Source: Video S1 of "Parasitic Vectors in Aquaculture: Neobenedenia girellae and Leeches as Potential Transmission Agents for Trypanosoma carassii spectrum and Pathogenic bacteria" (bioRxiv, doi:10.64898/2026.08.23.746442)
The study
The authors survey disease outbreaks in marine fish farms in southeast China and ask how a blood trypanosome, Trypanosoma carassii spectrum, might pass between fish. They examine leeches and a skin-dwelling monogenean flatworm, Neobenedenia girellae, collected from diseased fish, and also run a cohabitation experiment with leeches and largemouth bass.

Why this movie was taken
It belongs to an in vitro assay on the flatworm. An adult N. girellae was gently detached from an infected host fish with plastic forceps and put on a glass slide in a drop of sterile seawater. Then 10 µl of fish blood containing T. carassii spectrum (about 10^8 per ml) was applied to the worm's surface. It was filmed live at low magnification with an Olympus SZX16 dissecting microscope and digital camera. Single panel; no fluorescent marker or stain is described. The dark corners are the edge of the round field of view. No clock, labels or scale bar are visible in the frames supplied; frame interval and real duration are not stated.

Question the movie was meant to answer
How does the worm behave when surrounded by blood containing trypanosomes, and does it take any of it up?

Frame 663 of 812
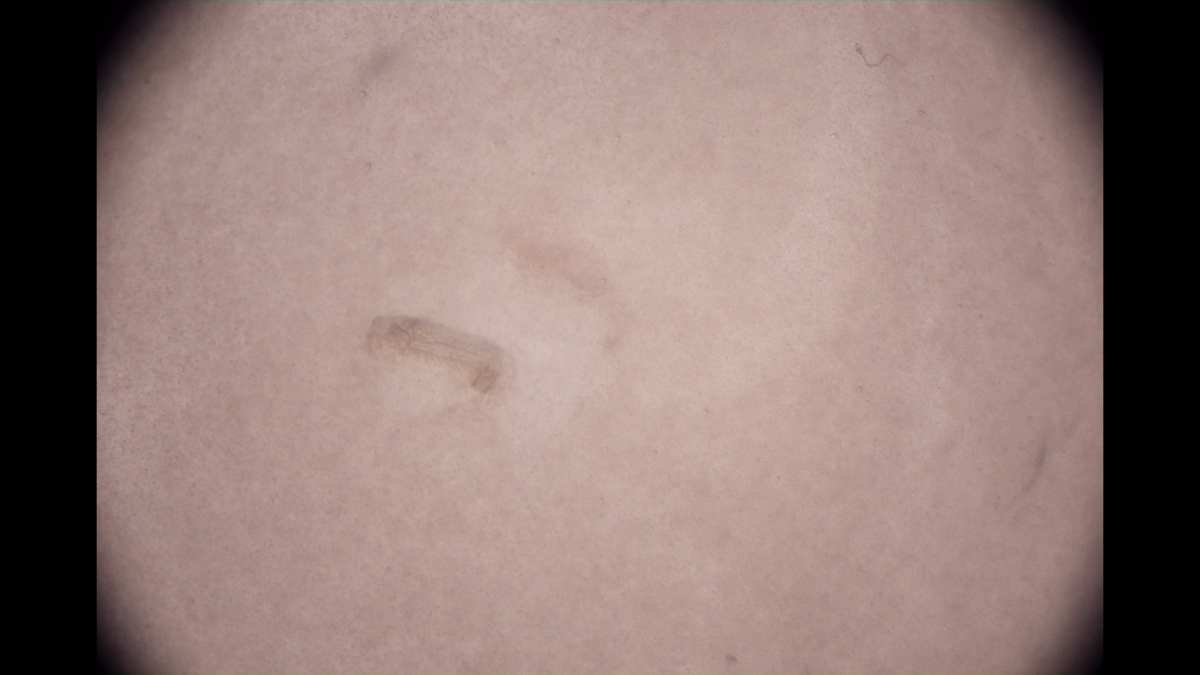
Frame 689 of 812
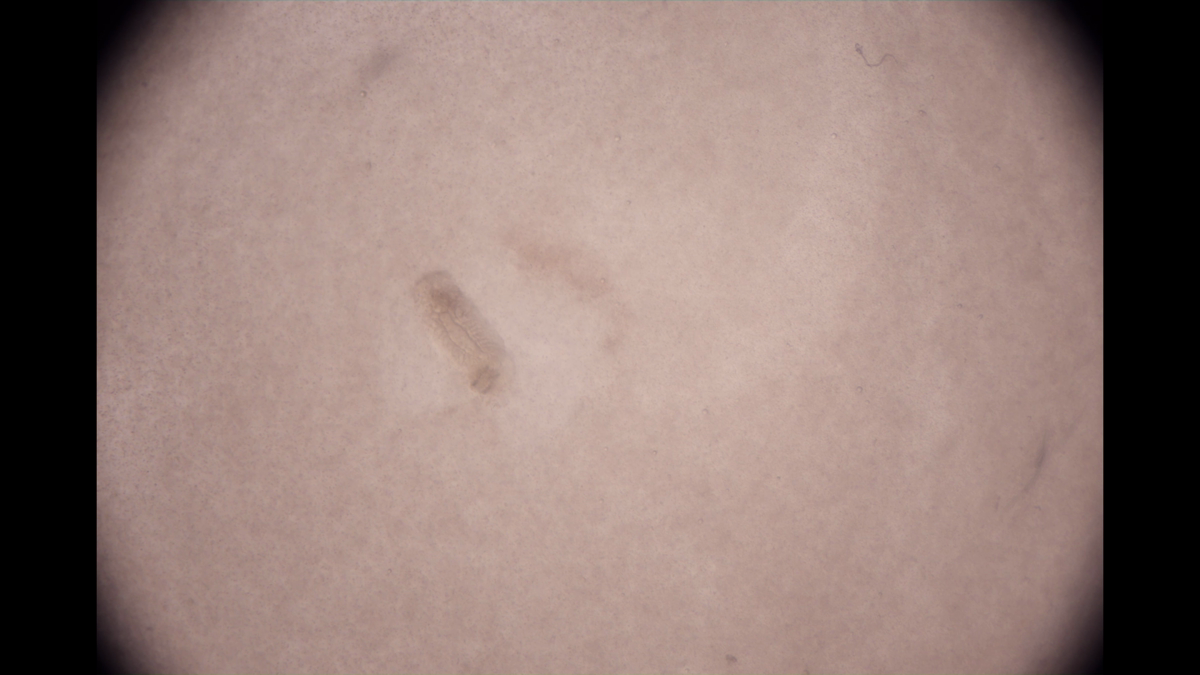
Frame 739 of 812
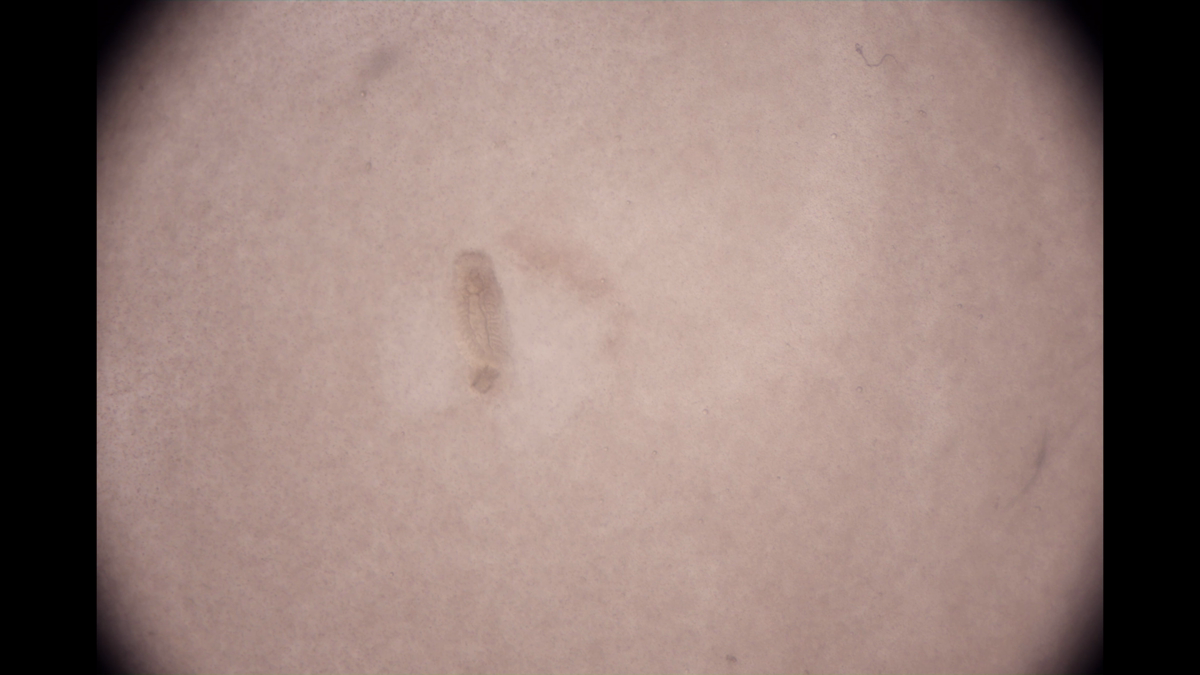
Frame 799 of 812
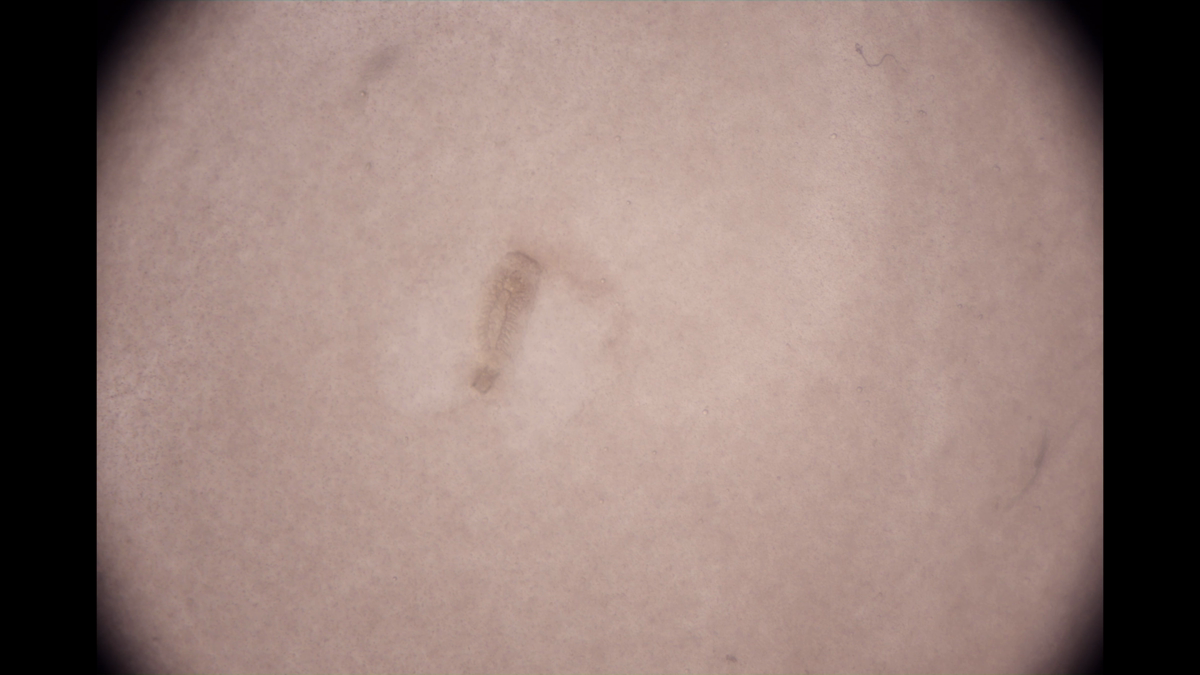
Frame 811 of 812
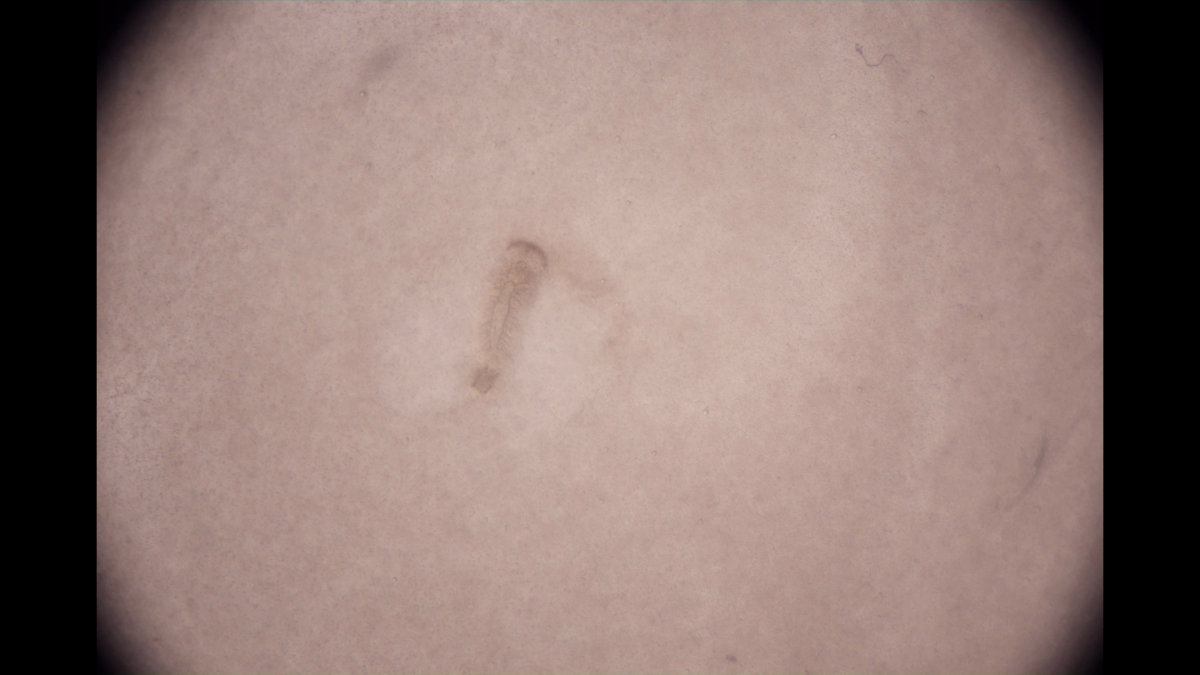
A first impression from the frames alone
Lasting dark patch appears in the front body while the worm works the ground away from the blood arc. Seen: after the curl, the head reaches over tinted ground away from the arc. A dark patch shows along the leading front margin by 649-663, lies over the pharynx region by 689, and is still there at long stretch (787) and at the end (811). Shortening alone does not explain it. Known: N. girellae grazes host surfaces using a muscular pharynx. Inference: if the surrounding tint is a thin layer of settled blood, the worm may have taken up this film, or swept it into a fold, rather than fed on the conspicuous arc. If so, uptake should be looked for at the swept ground. Against this, the patch is brown rather than arc-coloured, and the front also looks dark at 163 and 463. A bunched margin, a contracted pharynx or shifted gut contents would fit too.

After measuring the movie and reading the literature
Flatworm's front darkens on one side mid-sweep
In one film of one fish-skin flatworm dosed with blood, a lasting dark patch appears on the leading side of the front body during a single sweep; it starts at the body edge, and the film cannot show whether it is swallowed blood, swept-up blood or changed tissue.

The deciding tests for uptake (rinse, labelled cells, sectioning, a no-blood worm) cannot be run on this movie, and the two indirect tests that could be run did not support a blood origin. What follows concerns one worm and one event.

The worm is anchored by its rear attachment organ and swings its body over the slide like a wiper. During a sweep at about frames 635-690 the front body darkens, as the first reader saw. Of 67 late frames (about 27 distinct), 42 can be matched to frames 1-300 for both length and width, and all 42 are darker in front than the darkest match; against frames 1-500 it is 54 of 54. Comparing the two sides of the worm within each frame, 67 of 67 late frames exceed anything before frame 300, though not every value before 621. The patch is therefore real. It is not wholly new: a weaker darkening followed the earlier sweep and arc visit and then faded.

The patch does not begin at the mouth. It begins as a dark line and clump on the leading side margin at 635-649, lies beside the pharynx by 663-689, then extends back along that side. This fits material gathered by the leading edge, or a folded margin, better than immediate swallowing. The body is narrower at onset, so a fold probably contributes, but width-matched frames remain darker and summed opacity rises. I lean towards gathered material at about 40%; tissue change (30%) and swallowing (25%) remain open.

The ground gives only partial support. Crossed tiles brightened more often than uncrossed ones (57 of 91 versus 80 of 266), but 12 crossed tiles darkened, two patches brightened slowly with no worm on them, and ground inside the arc darkened. Film movement without contact therefore also occurs. The colour of the one-sided excess is flatter than the blood arc, with methods disagreeing, and balancing lost film against gained opacity failed its own control.

The paper states that Video S1 confirms ingestion. At this magnification I saw no blood entering the mouth or gut, and the text, supplement passages and figures opened (1, 2, 6) show no rinsed or no-blood control for this assay. Related skin monogeneans graze epidermis and mucus, and some have had blood pigment in the gut (PMC11978555). What is left is a small, ambiguous instance of grazing behaviour, with one practical caution: separate blood on the worm from blood in it.

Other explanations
A. Swallowed film in the pharynx and front gut (about 25%). For: patch beside or over the pharynx by 689, spreads backward by 739-785, lasts; the authors report ingestion. Against: begins at the side edge away from the mouth; stays one-sided; no mouth or gut filling resolved; colour not clearly blood.
B. Folded, thickened or contracted front tissue, or shifted pigment or gut contents, with nothing added (about 30%). For: straight fold-like edge at 635-649; body narrower at onset (half-width about 16-17 px at 657-690 versus 20-21 px at 381-450); flat excess colour; earlier reversible darkening. Against: 42 of 42 length-and-width-matched late frames are still darker; summed opacity rises. Local folding hidden within the same outline is not excluded.
C. Focus, height or lighting artefact (about 5%). For: some late rise in rear opacity; coloured fringes. Against: one-sided within single frames; stable lighting.
D. Film on the ground seen through the worm: unlikely, since late in the movie the worm lies mainly over paler ground.

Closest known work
Nearest opened: PMC11978555 (keyword passages): monopisthocotyleans typically feed on host epidermal cells and mucus; blood pigments have been found in the gut of some (citing Kearn 1963 and others); the Entobdella soleae pharynx pumps sea water into the branched gut and can evert. Same: suction feeding by related skin monogeneans, occasional blood uptake. Left as new: only the live record of one N. girellae on glass whose front darkens from the side margin during a sweep over tinted ground.
PMC8538979 (keyword passages): N. girellae feeds on mucus and epithelial cells and has a large six-lobed pharynx. Same species, no live feeding.
PMC4506988 (keyword passages): Neobenedenia distribution on the host; no feeding mechanics in those passages.
Seen only in search lists, not opened: PMC13268608, PMC4837276, PMC4181869, PMC5802902, PMC11752739.
Eight searches returned no description of this behaviour; older monogenean feeding papers are mostly outside the open collection, so this absence is weak evidence.

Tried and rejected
Shortening or narrowing as sole cause: rejected by length matching and length-plus-width matching (42 of 42). Drift and lighting: rejected. My first claim that ground pales only where the body passed: withdrawn, since 80 of 266 uncrossed tiles brightened, 12 of 91 crossed tiles darkened, and patches changed slowly without contact. The red/green map made the patch look red, but its red-to-green proportion barely changes with time (from a check values). Colour as a blood test: inconclusive. Film-loss versus worm-gain balance: failed, the never-crossed control showed similar noise. The first worm mask was cropped at the top and replaced.

